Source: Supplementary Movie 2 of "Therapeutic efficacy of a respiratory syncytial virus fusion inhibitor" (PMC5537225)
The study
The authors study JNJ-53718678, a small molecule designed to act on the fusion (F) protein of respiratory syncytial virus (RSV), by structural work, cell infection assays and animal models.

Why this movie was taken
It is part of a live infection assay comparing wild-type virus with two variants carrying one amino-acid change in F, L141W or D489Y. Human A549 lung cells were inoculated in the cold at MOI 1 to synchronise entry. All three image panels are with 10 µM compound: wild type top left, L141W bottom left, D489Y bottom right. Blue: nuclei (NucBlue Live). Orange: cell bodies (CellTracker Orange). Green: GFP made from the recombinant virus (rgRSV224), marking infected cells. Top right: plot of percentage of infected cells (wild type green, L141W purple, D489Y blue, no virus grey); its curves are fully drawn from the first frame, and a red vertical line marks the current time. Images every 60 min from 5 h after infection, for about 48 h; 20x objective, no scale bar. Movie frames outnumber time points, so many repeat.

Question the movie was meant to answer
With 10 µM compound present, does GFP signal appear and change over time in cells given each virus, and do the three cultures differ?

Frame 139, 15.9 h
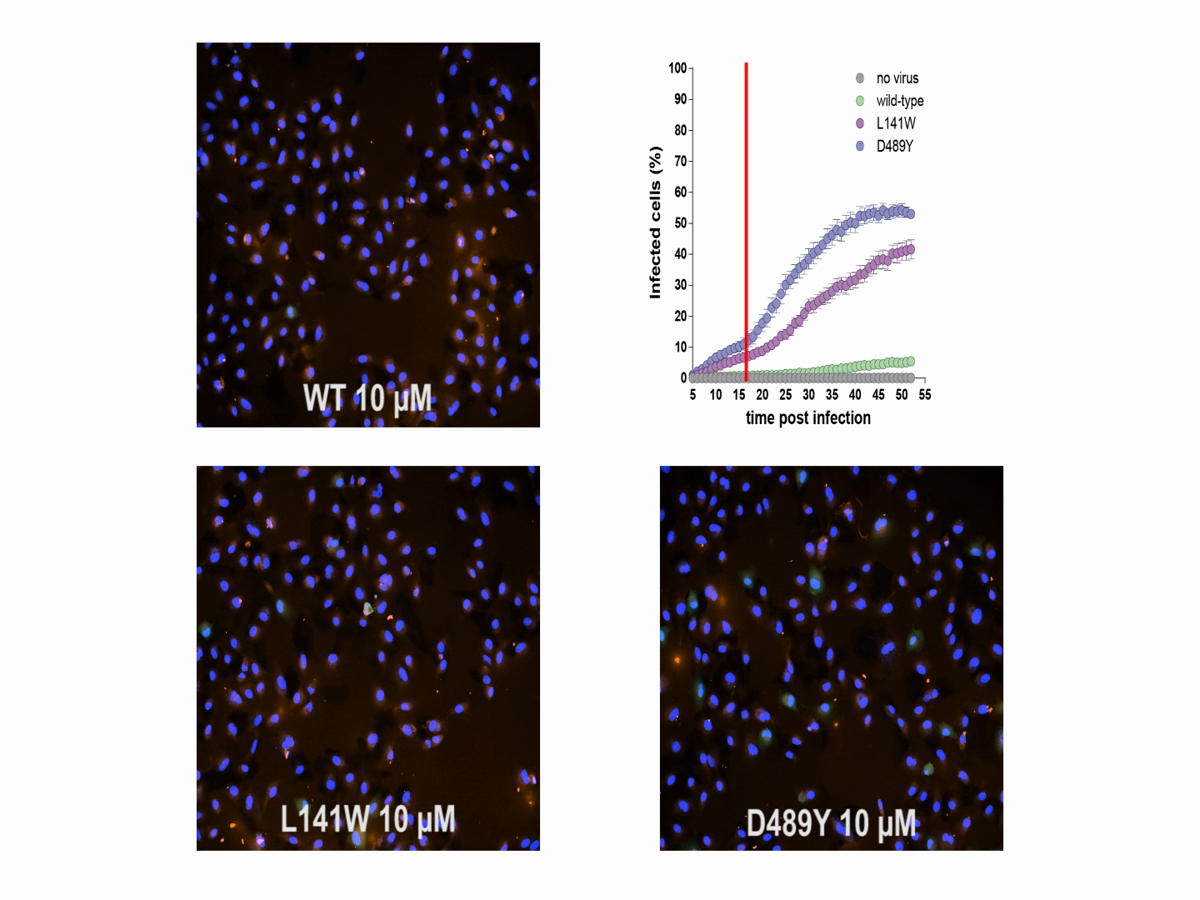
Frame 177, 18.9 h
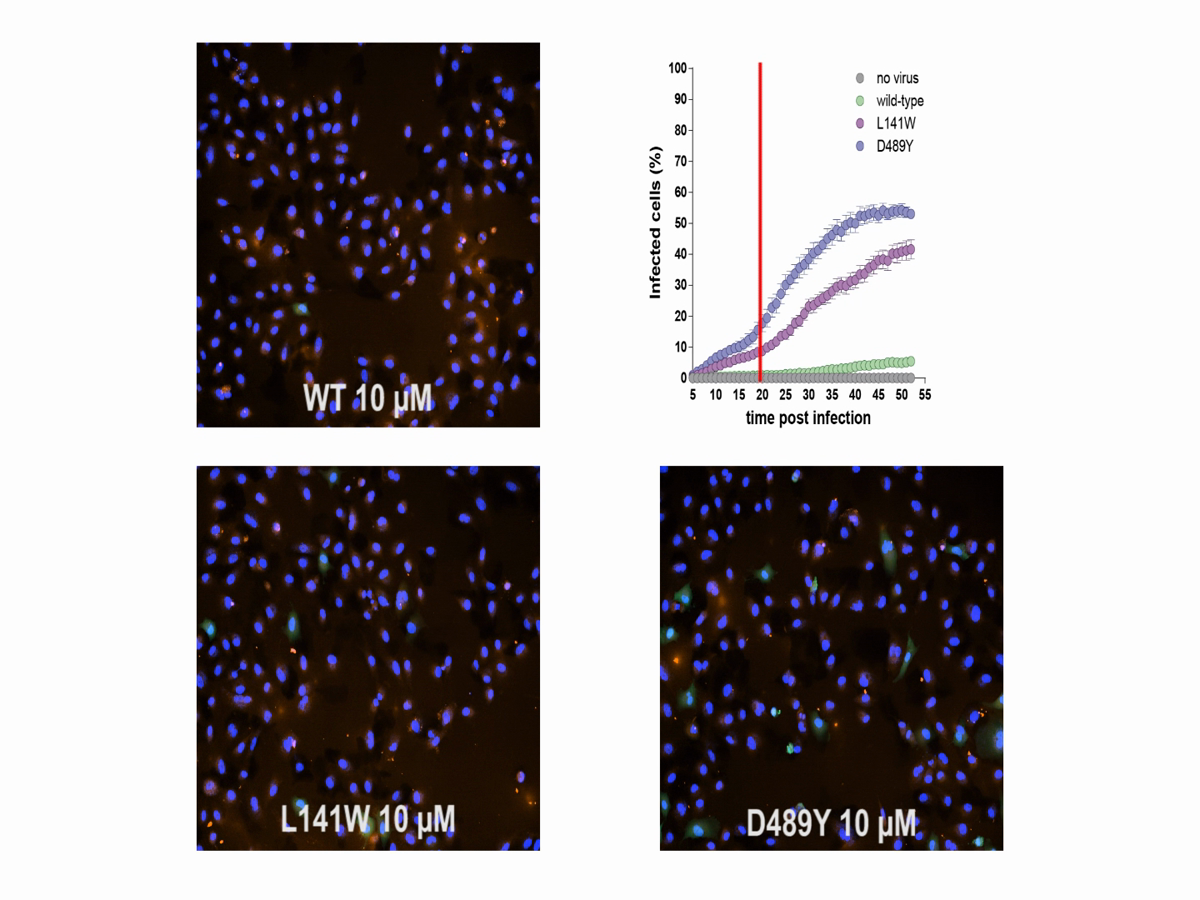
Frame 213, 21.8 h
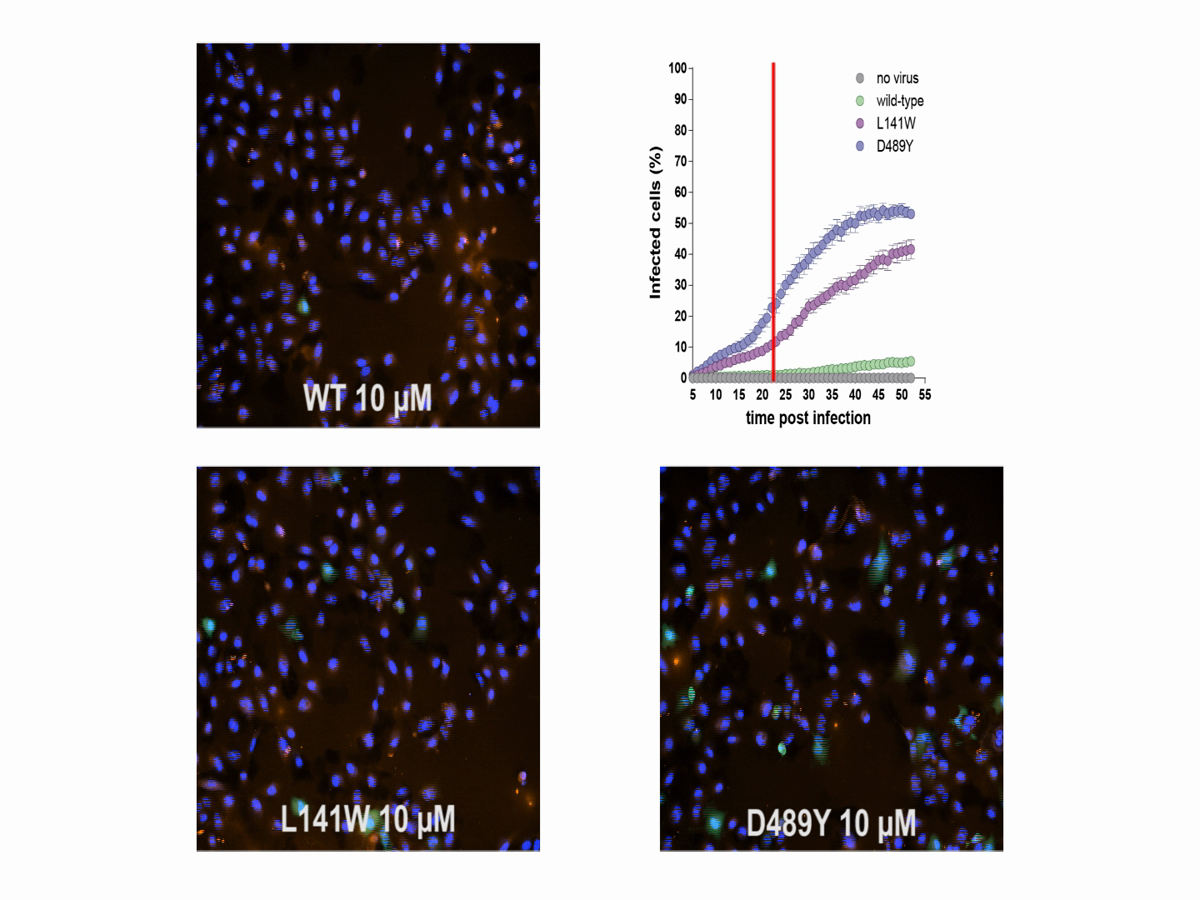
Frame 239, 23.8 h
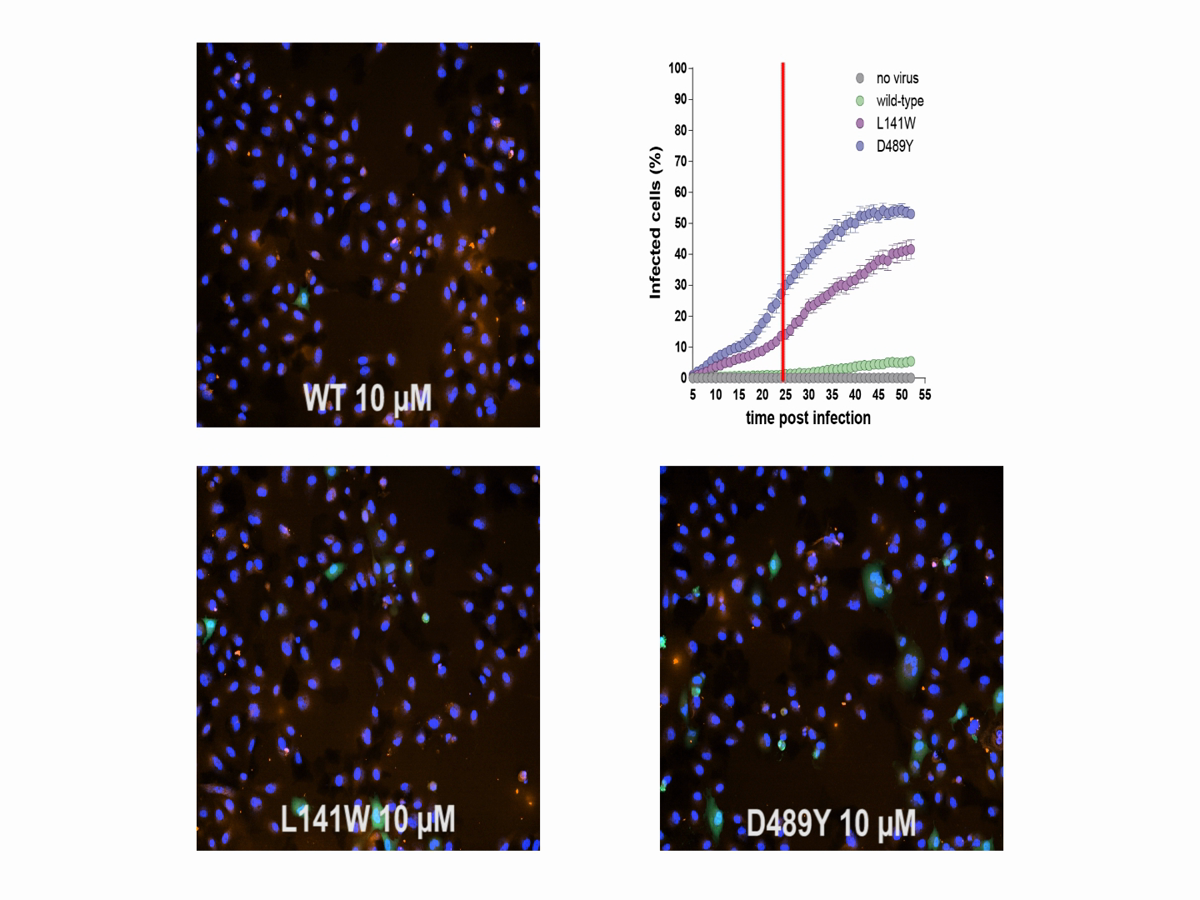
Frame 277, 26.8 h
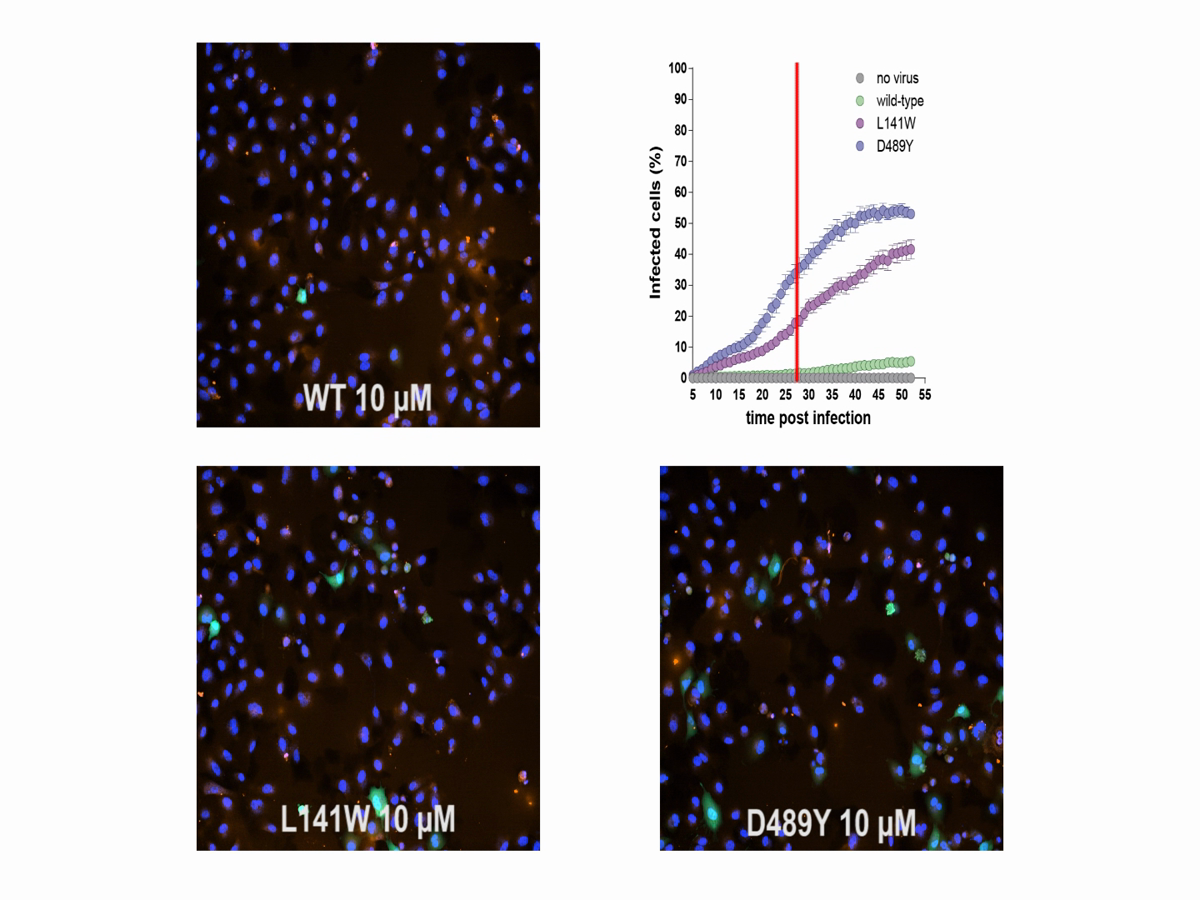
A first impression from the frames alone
Wild-type group forms where the first breakthrough cell died, too soon for infection to have begun at its death. Seen: one cell turns GFP-positive by about 15 h, contracts near 27 h and is gone by about 28-29 h. GFP reappears almost at the same place from about 36 h, and several neighbours follow one after another. Its neighbours were dark when it vanished. Inference: GFP needed about 10-12 h to become visible even in the variants. A gap of about 8 h therefore suggests transmission while the first cell was alive, at roughly 24-26 h. This would be local passage of nominally inhibited virus at 10 µM compound, through close contact, partial inhibition or a resistant genome. Each reading has different consequences for fusion inhibitors.

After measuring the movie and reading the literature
Neighbours of one dying infected cell become infected
Under a high dose of an RSV entry-blocking drug, five of the six cells nearest one dying infected cell turned green 8 to 21 hours later, but this was seen around only one first-infected cell, and the timing does not prove that virus passed before that cell died.

Two limits come first. The tests that would settle cause, antibody added after entry and sequencing of the focus, cannot be run on a movie. And the ring pattern described below was found round one donor; when I looked for it elsewhere it did not repeat.

In the wild-type RSV culture with 10 uM JNJ-53718678 one cell turns green at about 14 h, brightens, contracts at 27 h and loses its green content by 28-29 h. Total green peaks at contraction, so this reads as death, not bleaching.

Tracking backwards, five of the six cells nearest this donor, 12 to 23 px away, turned green at 35.7, 37.7, 38.4, 44.0 and 48.4 h; none of the next nine did convincingly. They were dark when it vanished. So the reader's observation is confirmed. One further member of the group was over 70 px away throughout the donor's life and walked in later.

Counts against a general rule: a second wild-type donor, which lit up at 25.6 h and left little time, had 0 of 5 positive near cells. Round variant donors at the same dose, near and farther cells turned positive equally often: 10 of 42 versus 19 of 72 for L141W, 32 of 132 versus 57 of 215 for D489Y. Those cultures have many donors, which blurs the test. Looser clustering of new near old positives was found in all panels, clearest in L141W at 10 uM, but small in others.

Was the gap too short for infection at the death? First-wave cells cross the same threshold at a median of about 13 h and a fastest 5% of about 10-11 h after nominal infection, perhaps 2 h less after warming. The first neighbour's entry back-dates to 22-25 h by the median and to 27-28 h by the fastest corrected lag. It is the earliest of five. Entry before collapse is likely (65-70%) for that cell only. The next two are undecided, and the last two need no early entry.

Local passage of incompletely inhibited virus from this donor or its remains is the best account (75%). Contact, residual virus, resistance and corpse uptake are not separated.

Fig 2f of the source plots the slow wild-type rise; the text read and the supplement do not describe its local pattern. RSV spread between A549 cells without drug is known (PMC5142808). In HIV, contact spread cost the fusion inhibitor T-20 only three-fold potency (PMC3320602), so a large contact escape should not be assumed. What remains is one traced focus.

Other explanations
1. Release at the collapse infected all neighbours. For: R2, R3 fit; R1 fits only the fastest lags. Against: R1 at typical lag. About 20% as a full account.
2. Independent late entry of inoculum, with chance grouping. For: other wild-type cells light up late away from this donor (25.6 h; left edge about 28 h); no near-cell excess round variant donors; 0 of 5 round the second wild-type donor. Against: 5 of 6 versus none convincing of nine. About 15%.
3. Same-time infection with slow GFP. For: no test excludes it. Against: baseline until 34-37 h, then rise from 6 to 16 units in about 3 h, as in first-wave cells. About 4%.
4. Resistant genome in the donor. Untested. For: success under drug. Against: first recipient came 21.6 h after the donor's onset, slower than the roughly 10 h between waves without compound. About 10%, compatible with local spread.
5. Uptake of the corpse by R2: bright debris on R2 at 42-46 h and the remnant nucleus nears R2 at 32-34 h. One cell at most. About 5%.
6. Bleaching, splices, or arrival of already green cells: rejected.
Rivals 1, 4 and 5 overlap the main reading, so the values do not add to 100%.

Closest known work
Nearest opened: PMC5142808 (passages). RSV-GFP in live A549 cells spreads to neighbours by motile infected cells and filopodia. Same: virus type, cell line, live GFP, local spread. Differs: no fusion inhibitor, no follow-up of a dying donor. Left as new: one traced wild-type focus under a fusion inhibitor.
PMC5537225 (source, opened): same data as percentages.
PMC3320602 (opened, passages): HIV cell-cell transmission needs about 40-fold more CD4-IgG2 but only 3-fold more of the fusion inhibitor T-20. A parallel in another virus; it does not favour a large escape from fusion inhibitors by contact.
PMC5365662 (opened, passages): F-derived peptide against RSV, EC50 0.86 uM when virus is preincubated and 8.3 uM after infection; bulk reading.
PMC13712803 and PMC3877983 (not opened, search text only): RSV/HPIV3 spread modes; HIV spread under protease inhibitors.
None of the results of 8 searches was seen to report single-cell local spread of wild-type RSV under a small-molecule fusion inhibitor.

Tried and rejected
Against my reading: ring test round variant donors showed no excess (L141W 24% vs 26%, D489Y 24% vs 27%), though their next-nine cells also lie near other donors, which weakens this test; second wild-type donor 0 of 5, with little time left. R4 was not a donor neighbour. In the no-compound and D489Y panels the distance clustering is small and in two D489Y/WT no-compound comparisons the median distance is equal to or above the null median (c0_WT lag 10, 38.0 vs 36.2; c0_D489Y lag 8, 52.5 vs 50.3). Wild-type 10 uM clustering includes autofluorescent false hits. Nuclear green/blue ratio too insensitive for onset; replaced by perinuclear green excess, which finds the obvious first wave. Left-edge donor persists to 52 h with two positives within about 50 px at 39.8 and 44.8 h, but the field edge hides other donors. Frame splices and bleaching rejected.

